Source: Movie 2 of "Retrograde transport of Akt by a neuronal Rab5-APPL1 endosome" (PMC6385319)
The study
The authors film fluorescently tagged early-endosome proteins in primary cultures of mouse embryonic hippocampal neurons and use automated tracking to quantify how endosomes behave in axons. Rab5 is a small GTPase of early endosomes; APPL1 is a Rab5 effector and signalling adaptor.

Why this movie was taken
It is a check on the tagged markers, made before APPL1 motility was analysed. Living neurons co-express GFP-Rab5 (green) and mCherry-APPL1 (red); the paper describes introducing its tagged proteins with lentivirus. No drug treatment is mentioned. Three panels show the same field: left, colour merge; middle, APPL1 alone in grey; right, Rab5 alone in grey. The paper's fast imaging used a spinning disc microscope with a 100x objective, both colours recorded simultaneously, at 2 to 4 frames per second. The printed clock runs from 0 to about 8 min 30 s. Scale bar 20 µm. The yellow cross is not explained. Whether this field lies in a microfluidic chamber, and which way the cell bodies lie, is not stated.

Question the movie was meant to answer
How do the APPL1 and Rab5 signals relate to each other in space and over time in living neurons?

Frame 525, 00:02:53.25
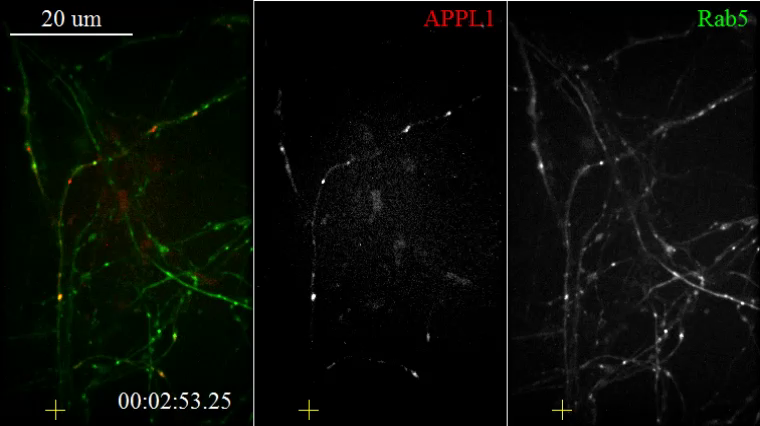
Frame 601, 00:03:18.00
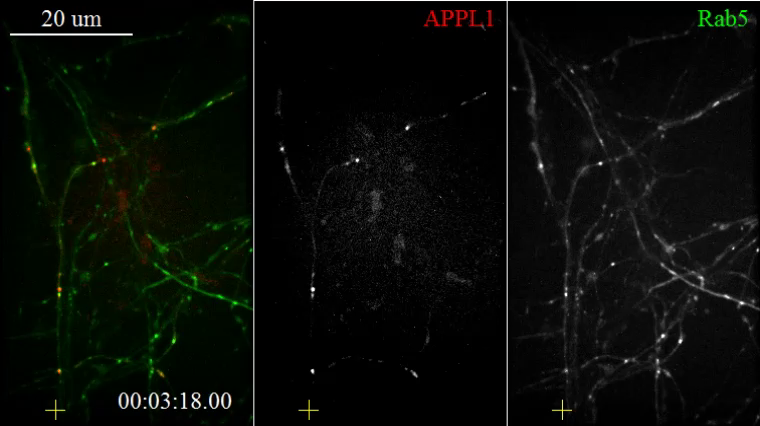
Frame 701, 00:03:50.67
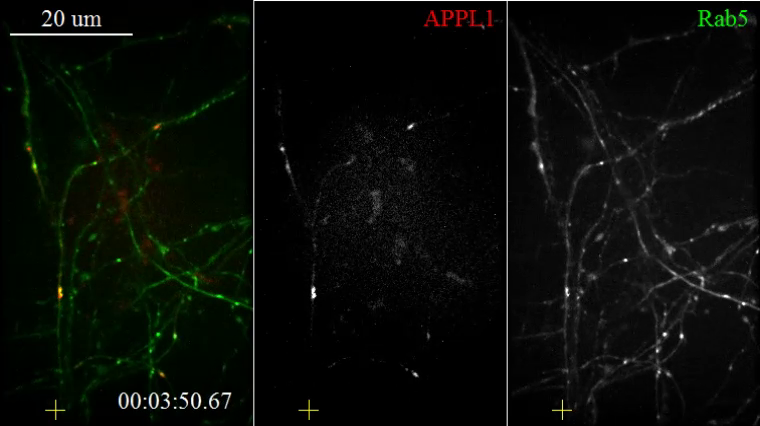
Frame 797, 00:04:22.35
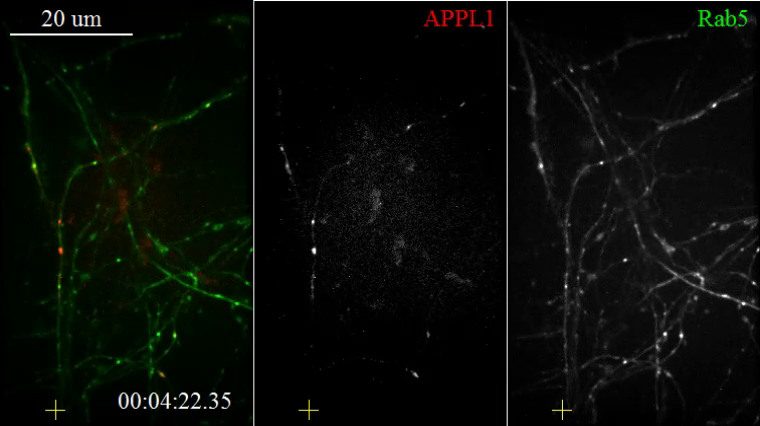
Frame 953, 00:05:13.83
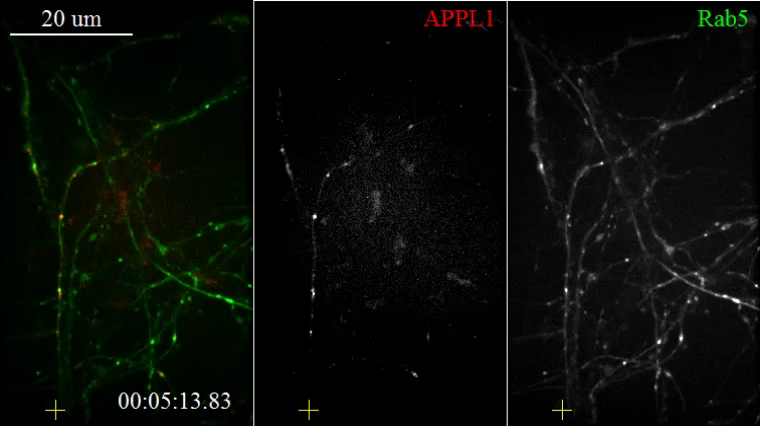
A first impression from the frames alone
Rab5-bright endosomes back up against the main traffic and meet incoming APPL1-rich carriers. Frames: Rab5-bright endosomes move backward at 2:38–2:52, about 6:13–6:24 and about 8:02, and each ends beside an APPL1-rich carrier, in a neurite where most APPL1 traffic goes the other way. Established: early endosomes can bear opposing motors, and Rab5 supports homotypic tethering and fusion. Inference: the motion may be a search or tethering behaviour that promotes exchange of membrane or coat. Three chance bidirectional excursions on a busy one-dimensional track would look the same.

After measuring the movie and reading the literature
Backward endosomes meet carriers, then travel together
In one nerve fibre, three of three highlighted endosomes backed up against the main traffic, came beside an oncoming carrier and then moved on with it, but five of nine comparable backward moves ended away from any bright carrier, so the film does not show that endosomes seek carriers out.

The test that the interpretation needs came out against it: backward-moving Rab5 endosomes in this neurite do not end near APPL1 carriers more often than shifted tracks predict (4 of 9 against 2.7 expected, p = 0.27), and forward-moving ones do so at least as often (6 of 10 against 2.5). Many axons, or a tether marker, could not be examined.

The three backward movements themselves are real. Kymographs along the bent neurite show APPL1-rich carriers running mostly one way in bursts, while Rab5-rich spots mostly rest. At about 2:40 a Rab5 spot left behind by one carrier slides back about 1.5 µm, meets the next, and moves on with it. At about 6:13 a Rab5 spot that had rested for some three minutes retreats about 5 µm towards a paused APPL1 carrier, stops about 1 µm short, turns, is caught up, and shares its path for about 20 s; the carrier then leaves and the Rab5 spot stays. At about 8:02 a spot jumps back 1.6 µm beside a carrier and moves on. This third spot carries both markers; the Rab5-only spot beside it does not move.

Reversals also happen without a partner. Five of nine APPL1-poor backward runs end 13-61 px from any bright carrier. In the lower-right neurite one double-positive endosome turns 11 times, 8 of them with no other APPL1 spot within 20 px. Vesicles with opposing motors reverse alone in vitro.

What follows the meeting is less easily dismissed: in 3 of 3 events the two signals share an onward path that time-shifted APPL1 matches in only 1.5-2.3% of shifts. But I chose those paths after seeing them, carriers bear some Rab5, and nearness alone is unremarkable for each event (14-24% of shifts). Tethering is therefore an inference, and a shared stopping place remains possible. Fusion is not shown: partners separate in event 2, and the APPL1 gain in event 3 may be one spot moving over another in a near-saturated display.

The paper uses the movie for co-localisation. Its Fig. 1 plots bidirectional and merging/splitting Rab5 tracks, and the text that I read or searched does not discuss encounters. Contact and kiss-and-run between APPL1 and EEA1 endosomes are known from whole-cell imaging. What is left is three examples in one neurite, with no second two-colour Rab5/APPL1 movie opened: a new case of a known kind, cause untested.

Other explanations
1. Directed search or attraction towards APPL1 carriers. For: 3 of 3 named events; loosest test 11 of 25 against 6.4 (p = 0.06). Against: 4 of 9, p = 0.27; forward runs just as near; in event 2 Rab5 turned forward about 1 µm short. About 8%.
2. Fusion or exchange on contact. For: in event 3 the APPL1 sum at the left falls from about 1000 to about 20 while that at the Rab5 spot rises from about 480 to about 1130 (index 488-498), with Rab5 changing less (about 560 to 670). Against: the carrier may simply have moved onto the spot, below resolution; event 2 partners separate; in event 3 Rab5 contrast before the jump (112) is about the sum of the two spots after it (67+39), so overlap, not fusion, explains that earlier join. About 12%.
3. A shared roadblock or varicosity stops both organelles with no link. For: APPL1 dwells at a few zones (x about 110-130, 190-200, 260-280, 340); 7 of 22 APPL1 stops lie within 5 px of a Rab5 peak against 2.5 for random places, which fits either a roadblock or a tether. Against: the pairs leave together. About 10%.
4. Two overlapping neurites or misregistration. Spots follow one path in both panels and coincide within 0-2 px when joined. Unlikely, though parallel axons cannot be excluded at this resolution.

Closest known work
Nearest opened: PMC10397212 (passages). Lattice light-sheet imaging of APPL1 and EEA1 endosomes shows collisions, kiss-and-run, fusion and contact-triggered conversion. Same: an APPL1 compartment meeting another early endosome. Different: EEA1 partner (reported absent from axons in the source paper) and whole-cell imaging. Left as new: 3 examples of back-up, meeting and shared travel with Rab5-rich endosomes in one neurite.
PMC10662051 (passages): vesicles with dynein and KIF16B reverse without regulators or partners; same reversals, in vitro.
PMC6385319 (source, opened): bidirectional motion and merging/splitting Rab5 tracks; not these encounters.
Not opened, abstracts only: PMC9359993 (kiss-and-run of Rab5 vesicles with sorting endosomes); PMC9845747 (review of endosome motility).

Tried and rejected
Chance test on all backward runs gave p = 0.002 (20 of 41 ends near APPL1) and p = 0.035 (10 of 16), but starts were as near as ends (20 of 41 and 9 of 16), because many runs are APPL1 carriers themselves; rejected as evidence. Brightest runs only: 4 of 7, p = 0.28. Single-event nearness: time-shift 24%, 14%, 14%; a bright APPL1 peak lies within 6 px of the three endpoints 44%, 15% and 52% of the time. The three shift probabilities in a check were not multiplied into a claim, because the paths were chosen afterwards. Automated tracking ended event 2 at x 106; it was joined by eye to 95, which moved it from 16 px to 5 px from APPL1 and so favours the finding. Intensity bookkeeping for fusion was rejected (near-saturated display, overlapping spots). The lower-right endosome carries APPL1 itself, so it is an imperfect control for APPL1-poor spots, and its first turns are uncertain because the tracker sat near the path end. Movies 1, 3 and 4 were seen only as projections, so crossings may be different axons.

